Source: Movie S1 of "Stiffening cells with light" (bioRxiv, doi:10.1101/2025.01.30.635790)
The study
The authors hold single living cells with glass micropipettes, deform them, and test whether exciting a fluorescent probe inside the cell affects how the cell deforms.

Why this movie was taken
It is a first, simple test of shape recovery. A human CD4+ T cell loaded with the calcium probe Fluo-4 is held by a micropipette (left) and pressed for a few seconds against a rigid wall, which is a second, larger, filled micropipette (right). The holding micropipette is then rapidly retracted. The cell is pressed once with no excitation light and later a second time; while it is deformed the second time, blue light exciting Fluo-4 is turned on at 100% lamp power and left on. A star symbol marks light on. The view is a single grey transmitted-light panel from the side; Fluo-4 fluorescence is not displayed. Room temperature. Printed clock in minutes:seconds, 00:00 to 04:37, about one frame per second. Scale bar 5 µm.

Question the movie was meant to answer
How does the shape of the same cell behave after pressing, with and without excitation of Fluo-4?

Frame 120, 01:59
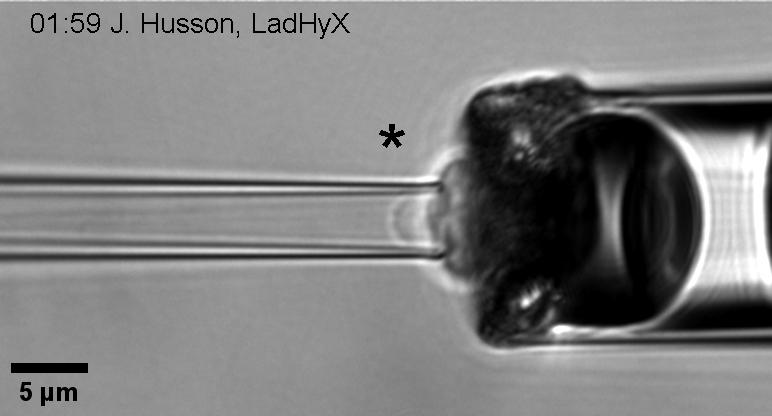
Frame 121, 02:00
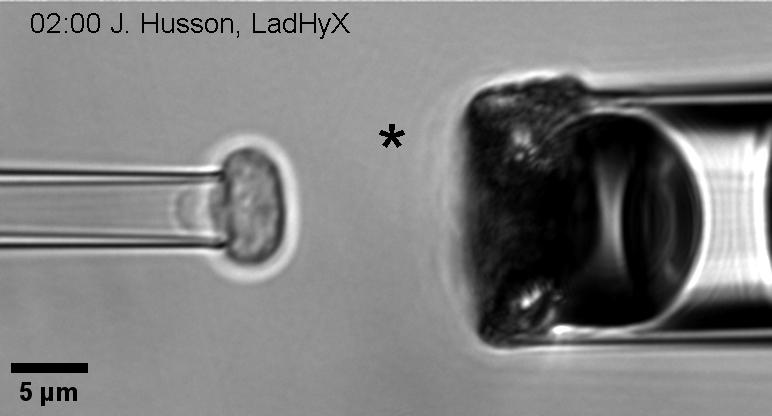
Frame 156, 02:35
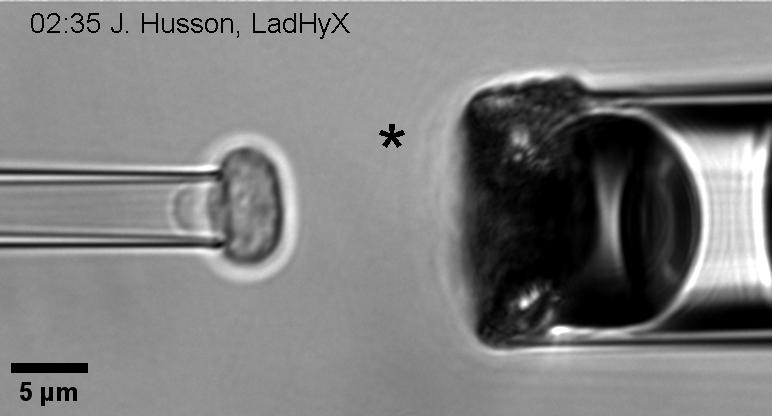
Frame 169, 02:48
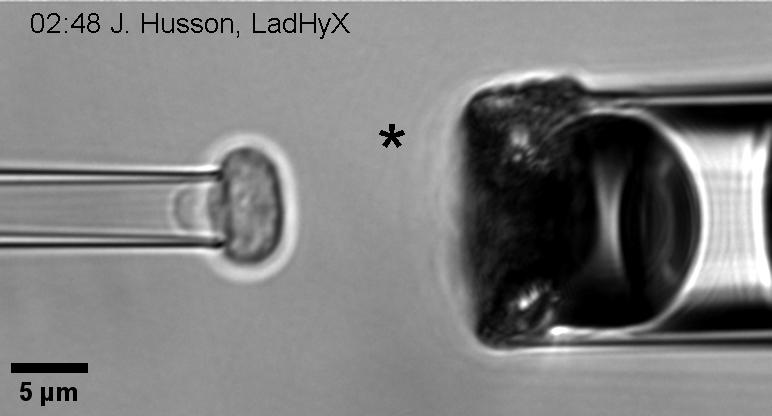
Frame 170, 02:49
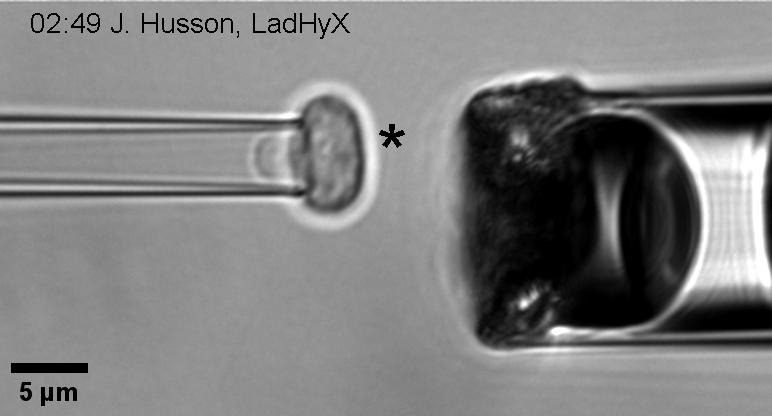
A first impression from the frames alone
Shape recovery is abolished, not merely slowed, and the cell is already set at or just after release, within 17 s of light onset. Seen: after the dark press the free part lengthened from about 4 to 5.6 µm with a relaxation time near 15 s. After release under excitation (02:00) it stayed about 3.5 by 7.5 µm for 48 s. The dark cell had gained about 0.4 µm by six seconds; the lit cell gained nothing. Known: excited dyes can generate reactive oxygen species able to crosslink proteins. Inference: the cell passed from drop-like to solid-like while still pressed. A merely weakened cortex should instead have let suction draw the tongue further in, which is not seen. The lit press was the second, was interrupted and had a somewhat longer final hold, and there is no light-only control, so the dye's role is not isolated.

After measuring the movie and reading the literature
Light-excited dye freezes a squashed T cell
In one T cell loaded with a fluorescent calcium dye, the squashed shape sprang back in the dark but stayed flat when the dye was lit during a second squash, which is what the authors themselves report and plot.

First, what is missing: neither this movie nor the paper's figure of the experiment has a matched dark second release or dye-free cells squashed under light. Everything below from the movie is one cell.

A T cell squeezed and released in the dark behaves like a slow viscoelastic drop. Its height falls from 7.98 to 6.76 µm with a time constant near 17-19 s and its outer edge moves out by 1.3 µm, of which about 0.25 µm is pipette drift. Pressed again and lit for 17 s before release, the same cell does nothing: height stays at 7.74-7.77 µm and body thickness at 3.25 µm for 48 s, with a scatter of about 5 nm. The one early shift moves both sides of the cell together and looks like the pipette settling. The reader's observation stands, with slightly different lengths.

The reader worried that the lit press was the second and was interrupted. That interruption is a partial control. At frames 90-93 the cell was squashed in the dark, visibly harder than before; at 94-96, still dark, height fell from 7.74 to 7.63 to 7.40 µm. This speaks against damage from a second press, but it is three frames, the last near the wall, and the cell's halo had already widened before light. The longer final hold remains uncontrolled. For dye-free light, the paper offers only indentation: 10 s of blue light stiffened cells no more than indentation alone.

The tongue lengthened in the dark but not under light, and when freed the cell kept both the disc and the pipette-shaped lobe without suction. That argues against a merely limp cortex. 'Solid' against 'very viscous', and crosslinking, are untested here; an antifade failed to protect in the paper. The moment of setting cannot be seen, because the held cell looks still in the dark too. 'Set at or just after release' is supported; 'abolished, not slowed' is supported only as a bound over 48 s.

None of this is new in substance. The source paper says lit cells do not recover at all, and Fig. 1B plots the flat lit trace from its first point beside a fitted dark recovery. It proposes ROS crosslinking and tests dose, cell interior, actin independence and hydrogen peroxide. In Movie S2 one lit Fluo-4 cell likewise stops its protrusion. An earlier study found that photosensitizer activation arrests endosomes with only about a 2-fold viscosity change, so stillness alone does not prove a solid.

What remains is modest: a partial internal control, and the question of why a 2.6-fold stiffening should give a permanent shape.

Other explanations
1) Second-press damage or fatigue: height fell in the dark at frames 94-96 after the deeper squash, but over 3 frames only, the last near the wall, and the halo had already changed; 0.04.
2) Longer final hold (about 23 s lit against about 16 s dark, frames): could slow recovery but hardly gives zero motion; no equal-hold dark control in this movie; 0.05.
3) Blue light alone without dye: no such arm here; the paper's DMSO cells given 10 s of blue light stiffened no more than unlit ones, repeated 4-s exposures gave 5.9% per cycle. That is an indentation test, not a recovery test; 0.04 as sole cause.
4) Loss of cortical tension, leaving nothing to round the cell up: against it, the tongue is not drawn in and the freed cell keeps a sharp disc and lobe; but suction is unknown; 0.15 as a contributor.
5) Adhesion, focus or tracking artefact: the cell is free of the wall, and the same edge measure finds the dark recovery; under 0.01.
6) Calcium-driven or rapid-death rigidity: not excluded by the movie; against it, non-calcium dyes and hydrogen peroxide stiffen too; 0.05.

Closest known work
Nearest: the source preprint 10.1101/2025.01.30.635790 (opened): same experiment, same conclusion. Left over are only two descriptive details: the dark interruption as an internal control, and the tongue lobe kept after release, 1 cell each.
PMC3874004, Aubertin 2013 (opened by passages): photosensitizer activation cut endosome diffusion 20-100 fold while local viscosity rose about 2-fold or less. Same: light plus sensitizer arrests intracellular motion. Differs: no large stiffening, arrest attributed to lost active transport. It warns that stillness does not prove a solid interior.
PMC5324053 (not opened, abstract): erythrocyte shape recovery depends on loading time, with fast and slow recoveries; bears on the hold-time rival, no light.
PMC8718804 (not opened, abstract): blue light alters PC3 cell motility; phototoxicity without mechanics.

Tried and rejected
Timing the setting inside the lit hold from texture: fails because the dark hold is equally still and much of the cell is hidden by the wall. Interior-texture freezing as a separate finding in Movie S1: rejected, because the late dark cell is also nearly still (0.981 against 0.993 at lag 10). The small rise of rim height after frame 106: too small and too close to the wall to interpret. First-pass star detection used wrong coordinates; onset was read from the frames instead. Template registration of the pipette included the cell and was not used for lengths. First texture test on Movie S2 had the star inside the box and was repeated with it masked.

